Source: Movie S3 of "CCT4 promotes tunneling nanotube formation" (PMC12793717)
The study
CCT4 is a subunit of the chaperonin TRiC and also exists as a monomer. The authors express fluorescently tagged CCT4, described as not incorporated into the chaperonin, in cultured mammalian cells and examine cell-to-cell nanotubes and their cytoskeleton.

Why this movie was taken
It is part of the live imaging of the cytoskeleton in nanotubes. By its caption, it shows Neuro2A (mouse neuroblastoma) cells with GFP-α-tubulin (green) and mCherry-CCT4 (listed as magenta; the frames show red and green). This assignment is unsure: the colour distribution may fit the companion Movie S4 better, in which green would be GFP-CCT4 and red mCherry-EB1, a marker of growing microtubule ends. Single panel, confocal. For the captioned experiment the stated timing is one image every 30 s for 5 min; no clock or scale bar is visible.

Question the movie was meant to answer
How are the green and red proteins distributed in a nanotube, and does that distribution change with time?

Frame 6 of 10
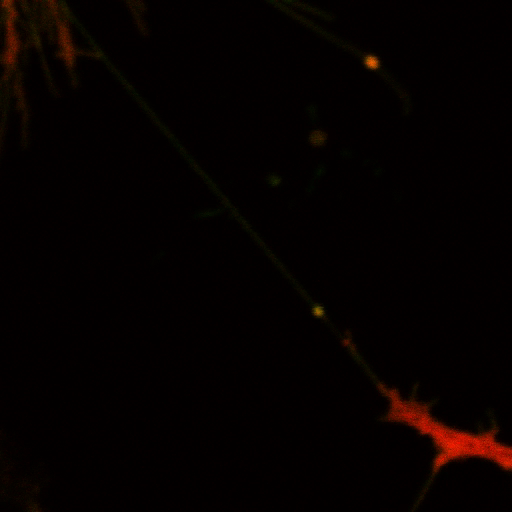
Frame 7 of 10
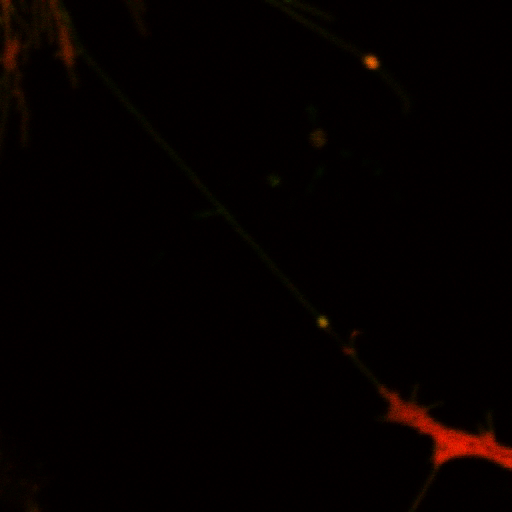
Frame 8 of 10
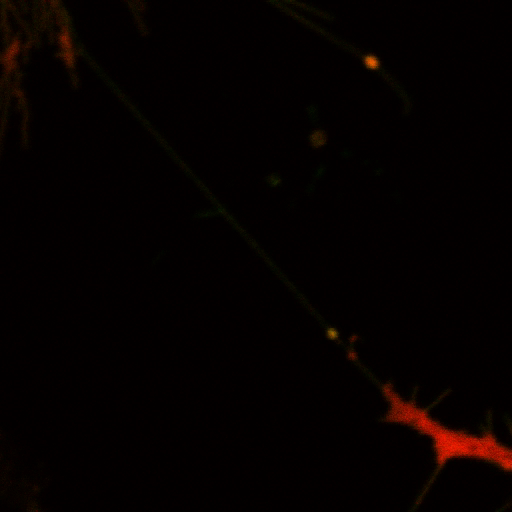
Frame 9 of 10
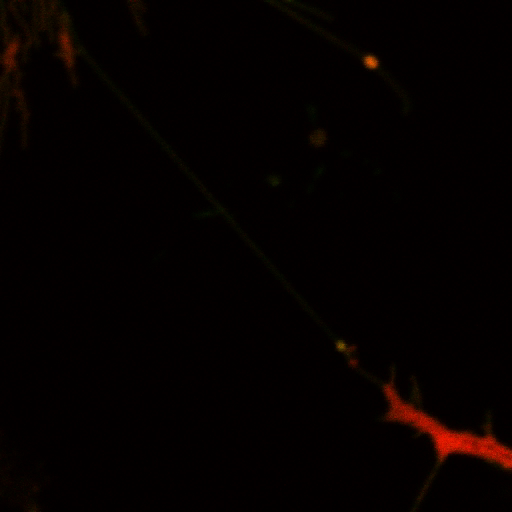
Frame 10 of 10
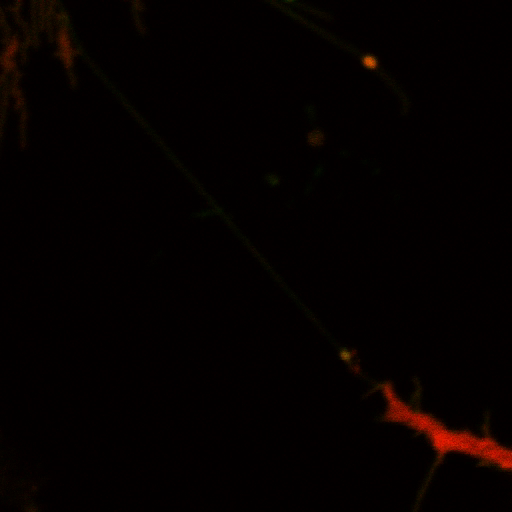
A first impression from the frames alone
The thread may be a sliding overlap of two protrusions, not one continuous tube. Seen: a fainter link lies between the mixed swelling and the mCherry spot, with fuller thread on both sides. A small hooked branch appears exactly there, folds back, and the last stretch bends at the cluster while the long stretch stays straight. Inference: one tube under tension should not kink at one point while staying straight elsewhere. A fine protrusion from the neighbour adhering side by side with one from the large cell would give a free end (the hook), a thin overlap and a kink. If so, the apparent bridge would be closed-ended and the swelling could be the large cell's advancing tip. Slack or a local hold on the substrate could also cause the bend.

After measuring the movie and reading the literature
A nanotube thins just ahead of its moving bead
In one filmed nanotube between two cells, one of the two tagged proteins is about half as bright just ahead of a travelling bead as behind it, and the step moves with the bead; this may mean that the bead is the tip of one cell's protrusion, but a bead moving inside one continuous tube is not excluded.

Nothing in this movie tests directly whether the thread is one tube or two: there is no separate membrane label, electron microscopy or photoactivation. What follows concerns one thread.

The first reader saw a faint link, a hooked branch and a late kink, and suggested two protrusions sliding over each other. All three features are real, with corrections. The link exists from the first frame. In 7 of 7 measurable frames its green signal is 0.47-0.59 of the thread behind the swelling. The step moves with the swelling. At six fixed places on the path, 17 of 17 green readings ahead of the swelling are 0.37-0.69 of a reference stretch; after it has passed, 22 readings are 0.66-1.02, and at each place all later readings exceed all earlier ones. A second bead shows no halving in 10 of 10 frames, but it is static and near a free end, so it is only a partial control.

The red channel does not agree cleanly: its readings overlap ahead and behind. Matching panels of Fig. 4B shows that green in the movie is mCherry-CCT4 and red is GFP-tubulin. The step is therefore seen in CCT4 and not established for tubulin.

The hook marks a branch point on the thread. It moves 48 pixels toward the neighbour as the stretch beyond it shortens from 97 to 40 pixels, so part of the swelling's 86-pixel run is shared with it. The kink is 8-10 degrees in 2 of 10 frames, when the neighbour's root also shifts.

Two threads too close to resolve should add their light. The link is dimmer in green than both sides, so an overlap there is unlikely. If two elements meet, the swelling is the better boundary: the tip of the large cell's protrusion on a thinner strand. That remains an inference, at about 40%. A cargo bulge in one continuous tube with more CCT4 behind it is equally likely, and the weak red step suits it.

The paper shows this sequence and marks both spots as moving puncta. It does not mention the step, hook or shortening, and it infers open ends from co-culture. The nearest work opened found opposed tips within bundled nanotubes of neuronal cells by cryo-electron microscopy; a review describes close-ended double filopodial bridges. What is left is a single live example of a bead-locked CCT4 step. It did not repeat, because the only other bridge, in Movie S4, goes out of focus. Its use is as a caution against reading a moving bead as transport through a lumen.

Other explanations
1. One continuous tube with a bulging cargo, with wider or more CCT4-rich membrane behind it: about 43%, not separable from the best reading here. For: the authors describe a moving punctum; cargo bulges individual nanotubes (PMC6341166); a membrane-protein step with little red step is easily given by membrane enrichment or tube width alone. Against: it does not by itself predict that the step stays at the bead; the other bead lacks one, though it is static.
2. Thin tether between two separated tips: about 12%. For: dimmest part lies between two bright spots, with a hook at one. Against: the gap shortens 55 to 17 px.
3. Focus, tilt or display artefact: about 5%. For: green is clipped at 0, which exaggerates dimness. Against: fixed positions brighten as the swelling passes; the link is not broader than the long side in f1-7 (sd 2.3-2.7 against 2.4-2.9 px).
Kink alone: root displacement or slack, about 75% (timing seen, cause inferred). Hook alone: an ordinary side filopodium is plausible, since the neighbour grows several in f5-10.

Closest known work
Nearest: PMC6341166 (opened, passages). Cryo-EM of neuronal cells: one apparent nanotube is often a bundle, with tips from opposite directions inside it, suggested to be extending or retracting; some ends closed. Same: tips within an apparent single bridge. Left as new here: only a live, bead-locked step in tagged CCT4 in one thread.
PMC13237313 (opened, passages): review of close-ended tubes in HeLa formed by twisting of a double filopodial bridge, citing Chang 2022 (PMC8967236; tried, not available). Differs: twisting; I could not check it for moving steps.
PMC13232226 (opened, passages): thin actin-only tubes closed or unresolved, thick microtubule-containing ones open. Differs: static.
PMC6997949 (opened, passages): review of open and closed ends in bundles; also mentions bulges moving along filopodia.
PMC13105407 and PMC10711657 (opened, passages): nothing closer in the passages read.

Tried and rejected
Red/green ratio as a cell fingerprint: long side 0.55-0.79, link 0.94-1.24, neighbour side 1.02-1.21 in f1-7, but large-cell filopodia give 1.5-2.0 like the neighbour's, and green is clipped.
A wider link window gave ratios up to 1.45 by including spot tails; replaced.
A clean red step at the swelling: not found.
Sliding of the long thread: no trackable marks; the fixed cross-piece is debris.
Overlap at the link: disfavoured by brightness. Kink as proof of a joint: rejected.

